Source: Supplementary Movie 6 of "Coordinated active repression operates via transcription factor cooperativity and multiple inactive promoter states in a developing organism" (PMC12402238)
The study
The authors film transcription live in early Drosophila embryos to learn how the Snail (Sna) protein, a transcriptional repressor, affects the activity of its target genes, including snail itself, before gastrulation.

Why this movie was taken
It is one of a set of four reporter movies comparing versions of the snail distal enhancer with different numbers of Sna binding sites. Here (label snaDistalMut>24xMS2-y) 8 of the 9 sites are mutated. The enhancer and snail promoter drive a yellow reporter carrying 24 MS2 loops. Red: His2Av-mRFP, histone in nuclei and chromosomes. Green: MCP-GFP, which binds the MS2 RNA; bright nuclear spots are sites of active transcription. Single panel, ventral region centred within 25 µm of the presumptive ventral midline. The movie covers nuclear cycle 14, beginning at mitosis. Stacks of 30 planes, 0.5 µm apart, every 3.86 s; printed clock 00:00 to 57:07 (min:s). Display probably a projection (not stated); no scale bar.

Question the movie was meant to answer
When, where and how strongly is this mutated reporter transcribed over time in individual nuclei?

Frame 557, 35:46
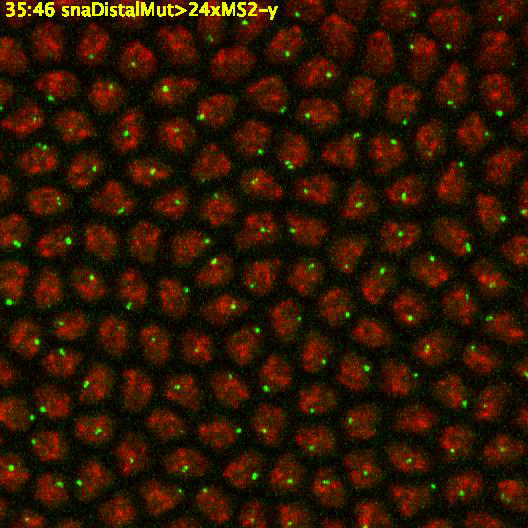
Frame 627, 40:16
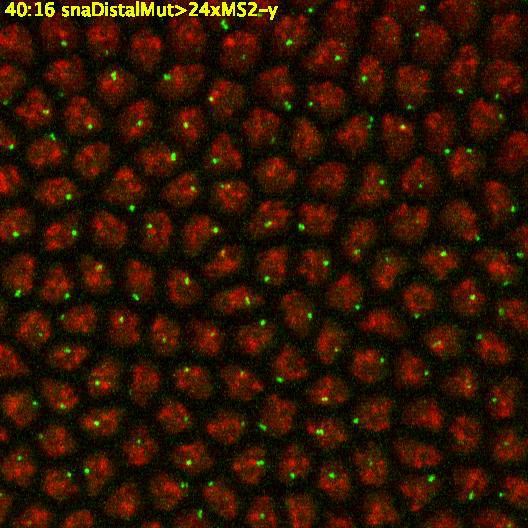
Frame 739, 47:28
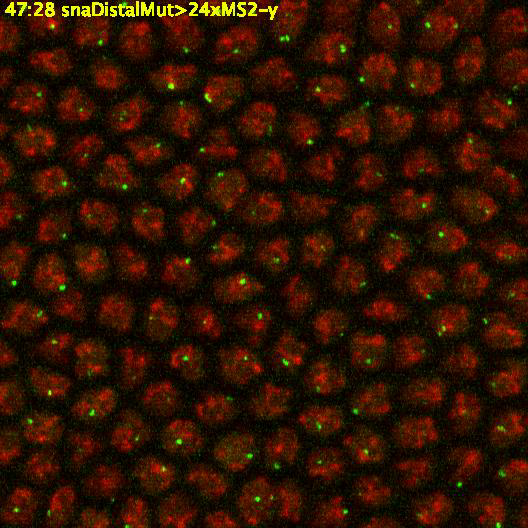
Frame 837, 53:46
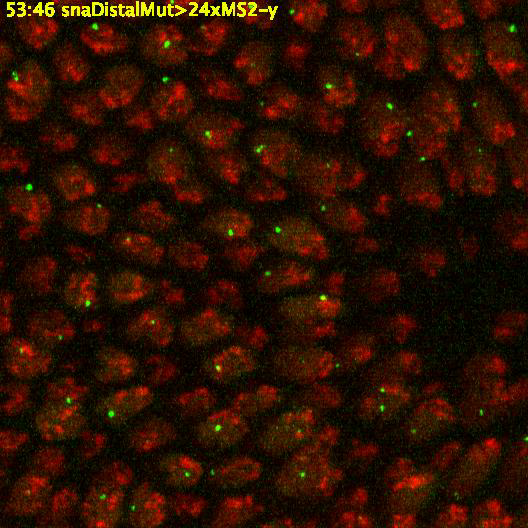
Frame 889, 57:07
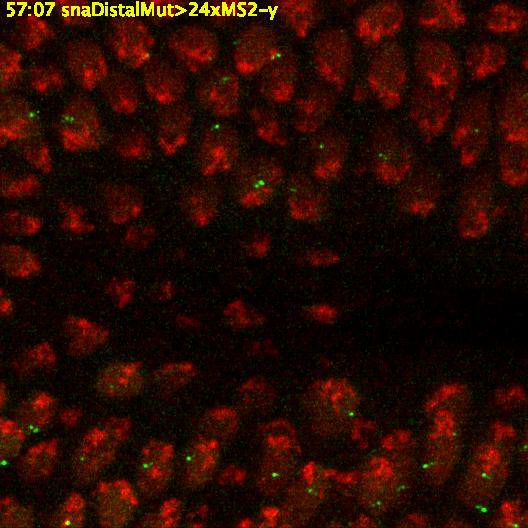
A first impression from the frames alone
Late loss of MCP-GFP spots may be geometric: the reporter end of a sinking nucleus could leave the imaged stack before its histone-rich cap. Seen: one nucleus is of ordinary size with a spot at 44:00-45:40, smaller with a faint spot at 47:20-47:28, and spotless by 48:53. It then persists as a shrinking, dense His2Av profile through about 55:27. Many other late small profiles are also rich in His2Av and lack a spot, while larger neighbours keep theirs. Seen at the end: spots mostly lie opposite the His2Av-rich end. Inference: if heterochromatin is apical and the reporter locus deeper, a nucleus moving basally, or a stack that no longer spans it, leaves only its apical cap in view. That nucleus would be scored as present but off. This could mimic Snail repression at just the time the study cares about, and would affect all reporter versions in the set. It goes beyond the notes' general depth caveat by predicting that spots are lost before nuclei are.

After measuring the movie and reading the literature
Sinking nuclei lose their transcription spot before vanishing
As the fly embryo folds inward, nuclei apparently slide out of the imaged depth, and many lose their glowing gene-activity spot a few minutes before they disappear themselves, so a gene that may still be active can look switched off.

Not testable here: these look like projections, so neither spot depth nor contact with the stack's deep face was measured. The cause below is inferred from profile size and polarity.

During ventral-furrow formation mesodermal nuclei move basally and tilt. The stack is about 15 µm deep. The first reader saw nuclei lose their MCP-GFP spot while the histone profile remained, and proposed that the reporter end leaves first.

The observation is real. The named nucleus loses its spot over frames 681-741 while its area falls from 818 to about 700 px, then shrinks to 178 px. In the main movie 61 of 95 tracked nuclei lost the spot while still visible, at a median 0.90 of starting area; they then fell to 0.48, and 2 of 61 never shrank. In four VK33 reporter movies 159 of 381 did so and 8 never shrank. At 50-53 min the active fraction rises from 0.00 below 400 px to 0.77 above 1000 px. One detail fails: spotless profiles are not richer in His2Av but poorer in nucleoplasmic GFP.

Geometry is the best explanation. Profile area predicts spots far better than time or distance from the furrow in all four movies, and loss also occurs in the site-less Core embryo, at its own later furrow. Endogenous sna-MS2 gives the contrast: its spots vanish before furrowing, with areas like those at which reporter spots persist.

Some results count against it. Time keeps a negative effect in four of four movies, some large late nuclei lack spots, and roughly 58 of 222 keepers shrank with the spot present. Spot-before-nucleus loss is weak in Alt (14 of 106).

The basal-locus part is less secure. The red-rich end faces the furrow, and about 136 of 174 spots lie in the far half of late tilted nuclei, as the known Rabl arrangement predicts. But en-face mid-cycle nuclei already give 65% of 111, and the late main movie alone (76% of 38) is hardly different.

The larger worry does not hold for the plotted results: Fig. 5 and the repression plots cover the first 30 min of nuclear cycle 14, about 15 min before the loss. I did not find the window of the transgene fits stated. A published MS2 protocol already warns against cutting off transcription sites. What is left is a measured gastrulation case of a known artefact, relevant to anyone scoring these four reporter movies beyond about 45 min. Whether hidden loci still transcribe, and whether truncation differs between loci, is untested.

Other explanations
(a) True late shut-off or Snail repression: 0.10 as main cause. For: negative time coefficient in 4 of 4 movies; some large late nuclei lack spots. Against: equal loss in Mut (8 of 9 sites gone) and Core (no sites); only 8 of 159 losers never shrank (Mut 2/61, Core 1/41, Alt 0/14, Distal 5/43). Contrast: in endogenous sna-MS2 the on fraction goes 0.69, 0.12, 0.01 at frames 301/501/601, with median area 974, 894, 796 px; that 18% fall resembles the mid-cycle fall in Mut (976 to 784 px), through which spots persist at about 0.9.
(b) Dimming with depth inside the stack rather than cut-off at its edge: plausible contributor (0.3). Not separable here; still geometric.
(c) Mechanical silencing in squeezed nuclei: 0.04. Not excluded directly, since it would also correlate with profile area; against it, nucleoplasmic green falls along with the spot and profiles then vanish.
(d) Bleaching or display scaling: below 0.02. Large neighbours in the same frames keep spots.
(e) Segmentation bias (small outlines catch fewer spots): contributes somewhat. Search extended 4 px beyond outlines, and the named nucleus shows a followed loss.

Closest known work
PMC7982776 (opened, keyword passages), nearest: MS2 protocol for Drosophila that calls it CRITICAL not to cut off transcription sites at the top or bottom of the stack and advises extra slices because nuclei elongate in nc14. Same artefact class. Left as new: the gastrulation case, a measured dependence on visible profile size in four movies, and loss before the nucleus disappears.
PMC8116211 (opened, keyword passages): apical pericentromeric heterochromatin and Rabl arrangement in early embryos. Gives the polarity; no live transcription.
PMC9183233 (opened, keyword passages): MS2 imaging through gastrulation, reporting a rise in a Notch-responsive enhancer; the passage returned did not discuss stack truncation.
PMC12402238 is the source paper.

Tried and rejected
Fade-time test: median 23 s late against 8 s mid-cycle in Mut, 15 s against 0 s in Core. Fading is if anything slower late, but mid-cycle values of 0-8 s show the linker was losing moving spots, so it neither supports nor refutes truncation.
First segmentation run gave no output; replaced by a check.
Endogenous sna as a second locus: no usable spots at furrowing, so untestable.
'Spotless profiles richer in His2Av': not supported.
'Mimics repression at just the time the study cares about': rejected for the plotted results, whose windows end at about 30 min, about 15 min before the loss.
Not run: raw-stack depth, deeper stack, constitutive VK33 reporter (no such data).

